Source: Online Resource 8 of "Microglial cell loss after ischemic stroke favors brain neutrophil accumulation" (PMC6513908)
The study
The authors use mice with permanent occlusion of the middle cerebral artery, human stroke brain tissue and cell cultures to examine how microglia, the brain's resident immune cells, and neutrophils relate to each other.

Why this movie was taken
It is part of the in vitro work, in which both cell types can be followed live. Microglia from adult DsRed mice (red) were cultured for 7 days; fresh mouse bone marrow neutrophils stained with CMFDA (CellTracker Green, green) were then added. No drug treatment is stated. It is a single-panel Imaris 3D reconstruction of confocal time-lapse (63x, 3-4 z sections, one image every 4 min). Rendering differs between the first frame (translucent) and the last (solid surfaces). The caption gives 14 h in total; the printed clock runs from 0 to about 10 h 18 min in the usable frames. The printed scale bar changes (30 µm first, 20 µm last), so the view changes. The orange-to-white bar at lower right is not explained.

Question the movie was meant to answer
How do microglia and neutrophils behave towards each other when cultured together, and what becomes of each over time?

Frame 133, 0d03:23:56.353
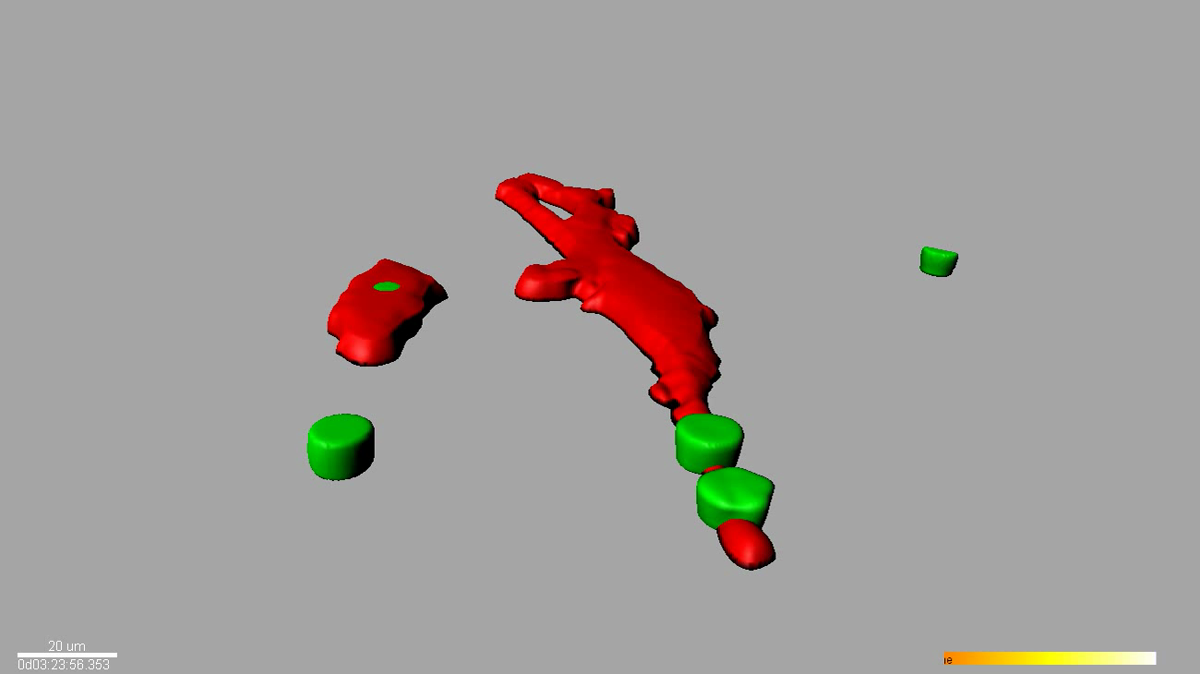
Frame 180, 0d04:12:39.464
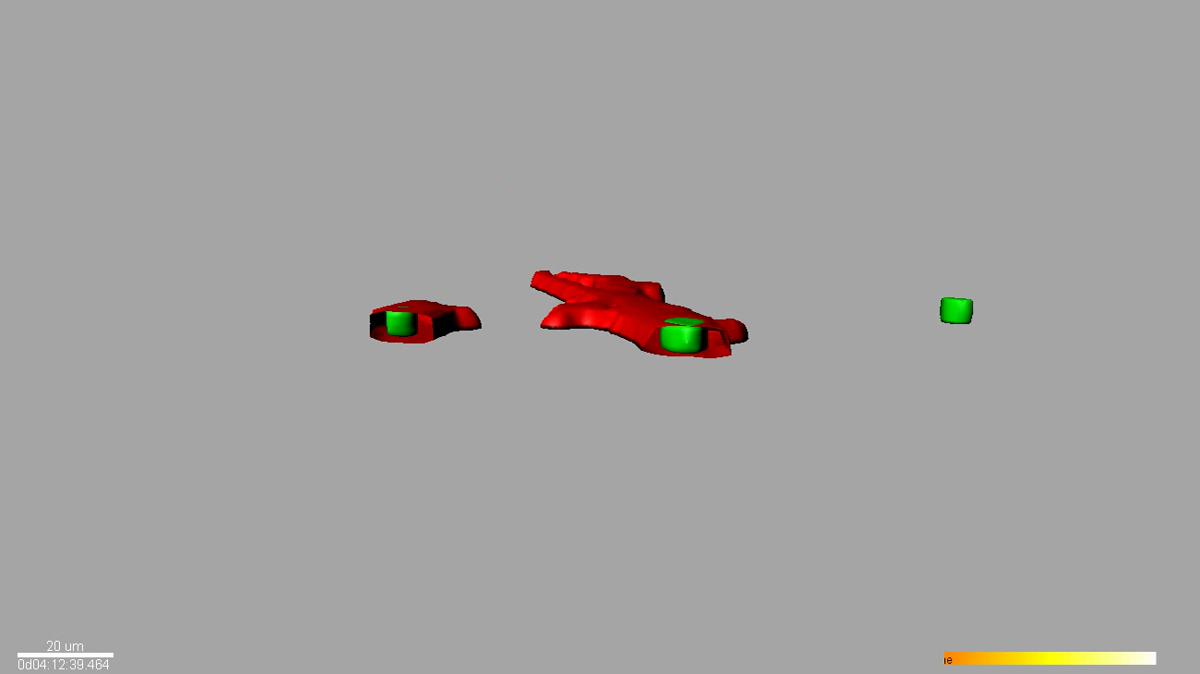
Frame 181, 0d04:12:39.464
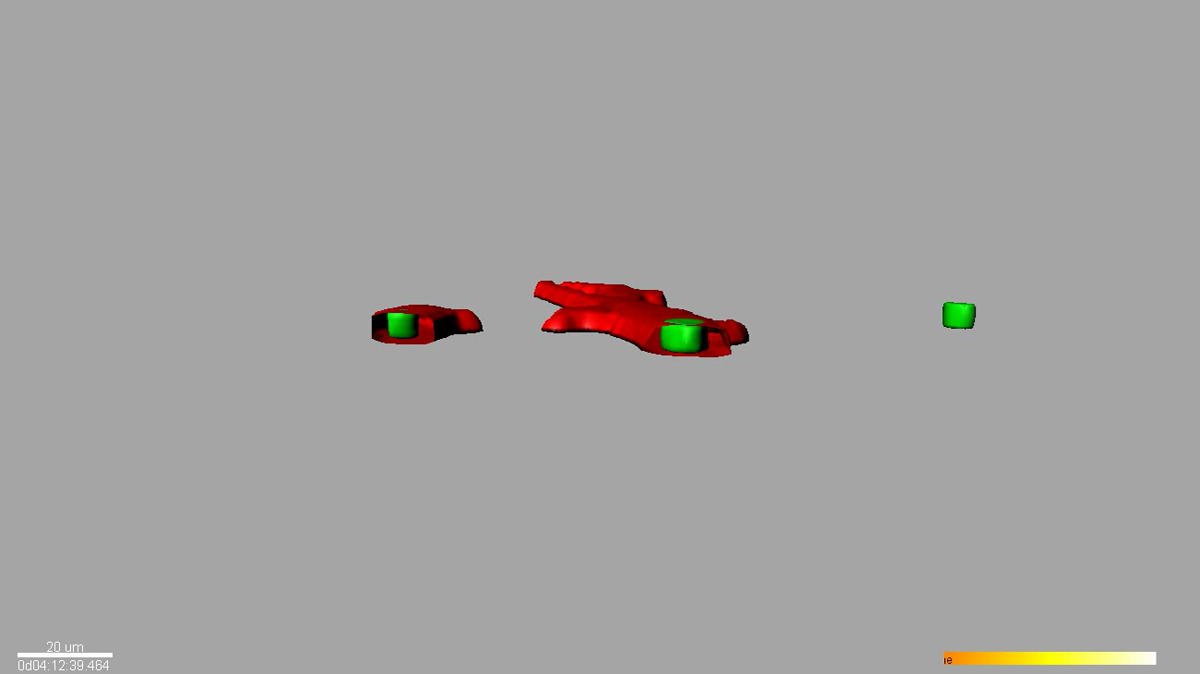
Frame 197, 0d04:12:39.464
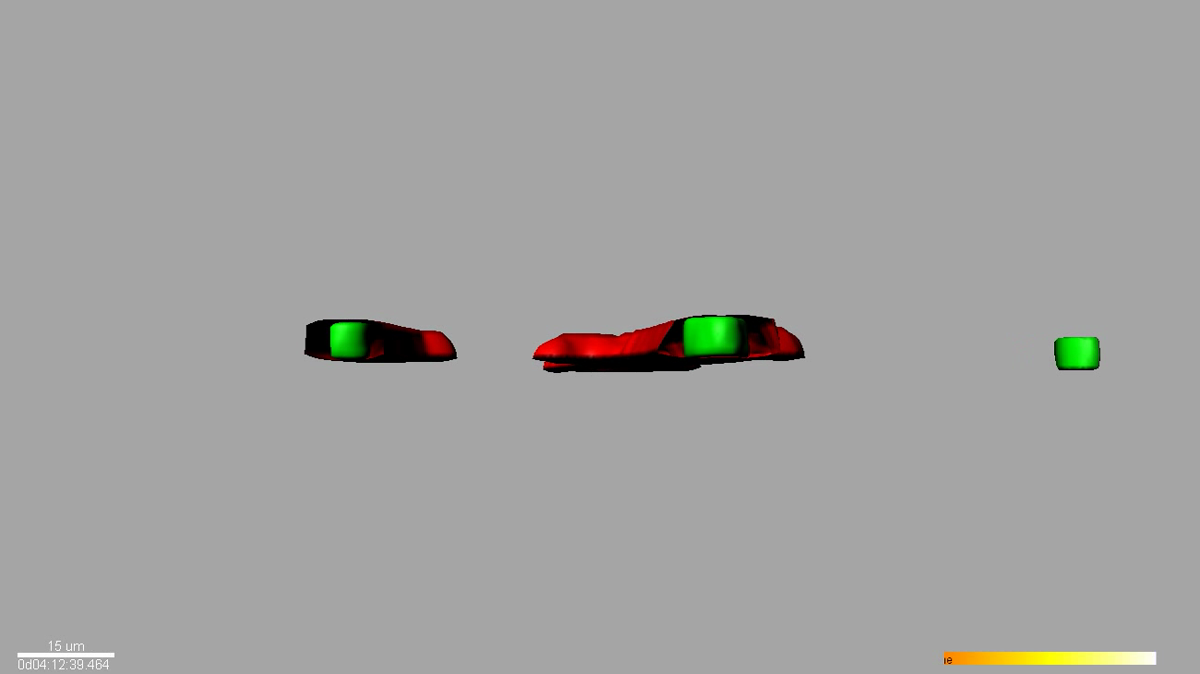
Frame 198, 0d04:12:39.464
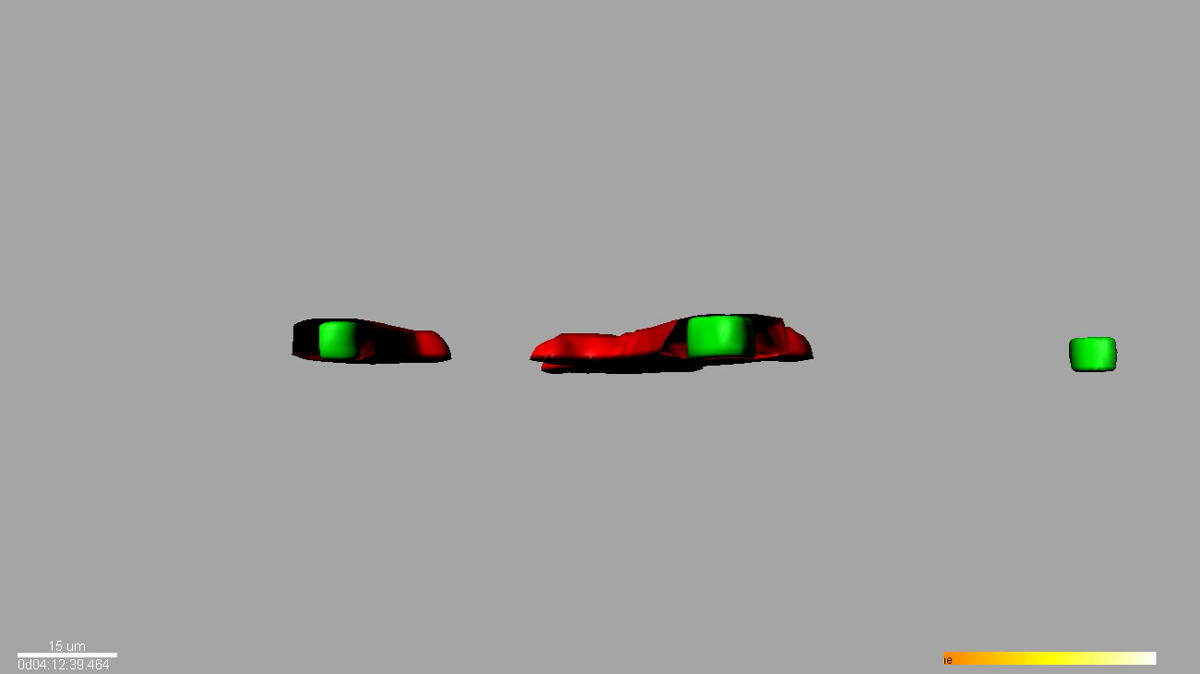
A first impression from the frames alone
A microglia appears to carry a whole neutrophil tens of micrometres along its process to the cell body before burying it. Seen: the inner neutrophil leaves its partner, moves along the process, reaches the ruffled base at about 3 h 58 min and becomes a flush patch in the body by 4 h 13 min. The process stays extended. My earlier note measured about 44 µm at 0.9 µm per minute in the companion fluorescence movie. Known: the notes cite zebrafish microglia carrying targets or phagosomes to the cell body. Inference: cargo coupled to retrograde actin flow, or to motors if already enclosed, could move inward while the arm stays out. Here the neutrophil still looks largely exposed during travel, so this would be surface transport before engulfment. Slow crawling by a live neutrophil is the main rival.

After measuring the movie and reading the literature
Microglia may reel in a fading neutrophil
In one cultured mouse microglia, a neutrophil moved about 32 micrometres inward along an arm at a steady pace, starting as its green signal fell by nearly half, and was then buried in the cell body; whether the microglia pulled it was not tested.

No stain for cell death, marker of microglial membrane or actin, or inert cargo is available, so who supplies the force is untested. What is seen is one steady trip, by one of two neutrophils on one microglia, with no independent repeat.

The first reader's observation is correct. The companion movie MOESM9 is the raw fluorescence of the same field, and timing matches: burial at 4:12:39 falls on raw frame 53. Neutrophil 1 moves 32 um inward at 0.78 um/min in a nearly straight line against time, then jumps 13 um into the body. Earlier the pair's centre only jittered, gaining at most 6.9 um inward over as many steps, although neutrophil 1 alone had already moved inward irregularly while bright.

Carried or crawling? As the steady trip begins, green signal falls by 47%, becomes patchy and then holds. A neutrophil touching no visible microglia swells, fades and then stays still, as a dying cell left alone might. Being cargo is therefore the simplest reading, at about 72%. Several findings weaken it. The second neutrophil also faded, but stayed on the arm, moved outward, and made its last fast approach only about 5.5 hours later. The bright patch grew more elongated during the trip. Sampling every five minutes could miss crawling shapes. A live crawling neutrophil remains at about 20%.

The claim that transport happens before engulfment is not established. A clear red wall appears only in the body, but the arm is very faint. Red at the travelling neutrophil is somewhat above the off-cell control in 6 of 9 frames, which may come from the arm beneath it, drawn tracks or a thin sheath. The exposed look in the reconstruction is probably a threshold effect. In the body, green signal vanishes in about 15 minutes while the cavity persists for longer; degradation, quenching and movement out of plane cannot be told apart.

The paper reports phagocytosis and draws the track; Fig. 6a shows start and end but not the carriage. Carriage of phagosomes from branch tip to body is known in zebrafish microglia (PMC9674339). What remains is a whole-neutrophil example in one cultured mouse microglia, with fading before arrival in 2 of 2 neutrophils. The human movie showed no comparable trip. A membrane-impermeant death dye, a microglial membrane label, one-minute imaging and fixed neutrophils as cargo would decide between the rivals.

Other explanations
1. Live neutrophil crawling along the arm (about 20%). For: irregular inward motion while bright (frames 31-40); free neutrophil 3 has a median step of 1.1 um; rising eccentricity of the bright patch. Against: steady speed with no reversals over 10 steps after fading, and no leading edge or uropod seen at 4.86 min sampling. Not excluded.
2. Phagosome closed at or near the process tip, then moved inside (about 45%, a form of the best explanation). For: the published zebrafish sequence (PMC9674339); slightly raised red at the travelling neutrophil. Against: no clear red wall before frame 53.
3. Surface transport with burial only at the body (about 27%, the first reader's version). For: clear red wall first visible at the body. Against: raised red in transit; insensitive test.
4. Others, mainly the body or arm itself shifting (about 8%). The neutrophil covers about 32 um before reaching the dense body, so body advance cannot be the main cause, but it may contribute to the last 13 um jump.
Excluded as the cause: camera drift or rendering. The raw movie shows the same track, and neutrophil 3 moves 1.2 um net over frames 43-53.
Global bleaching or focus as the cause of fading: unlikely, as the three drops come at different times (frames 35-39, 40-44, 45-48). Local focus change is not excluded.

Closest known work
PMC9674339 (opened) is the nearest: zebrafish microglia form phagosomes at the tips of long branches, average 20 um, which 'are subsequently transported towards the microglial cell body'. Same: capture on an arm, then inward carriage. Differs: apoptotic neurons in vivo and a membrane label showing tip closure; here neutrophils on one adult mouse microglia in culture. What is left as new: this target and cell type, the measured pace in one event, and fading before the final trip in 2 of 2 neutrophils.
PMC4553390 (opened): zebrafish spinal microglia extend processes and shift the body to the dying neuron; a different mode.
PMC6513908 (source, opened): the same event, reported as phagocytosis.
PMC2518865 (abstract opening only): directed virus transport on actin-rich protrusions; far smaller cargo.
PMC3791455 (abstract opening only): macrophage filopodia hold bacteria before a lamellipodium lifts them; different.
Neutrophil uptake by microglia in slices and filopodial pulling of beads were recalled as leads, but searches 35 and 36 did not find those papers.

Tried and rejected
Red-rim test for enclosure: finds the vacuole wall in the body (frames 53-56) but is inconclusive in transit, where red is above the off-cell control in 6 of 9 rims. The fixed-position vacuole reading after frame 56 was dropped as a measure of filling because the cavity shifts. Automatic cell-body front from a red threshold failed because of track overlays. Neutrophil 2's late trip was not calibrated for perspective; image rows in a check show faster approach over about 8.7-9.2 h but give no reliable speed. Human movie searched by eye for a repeat, none found.

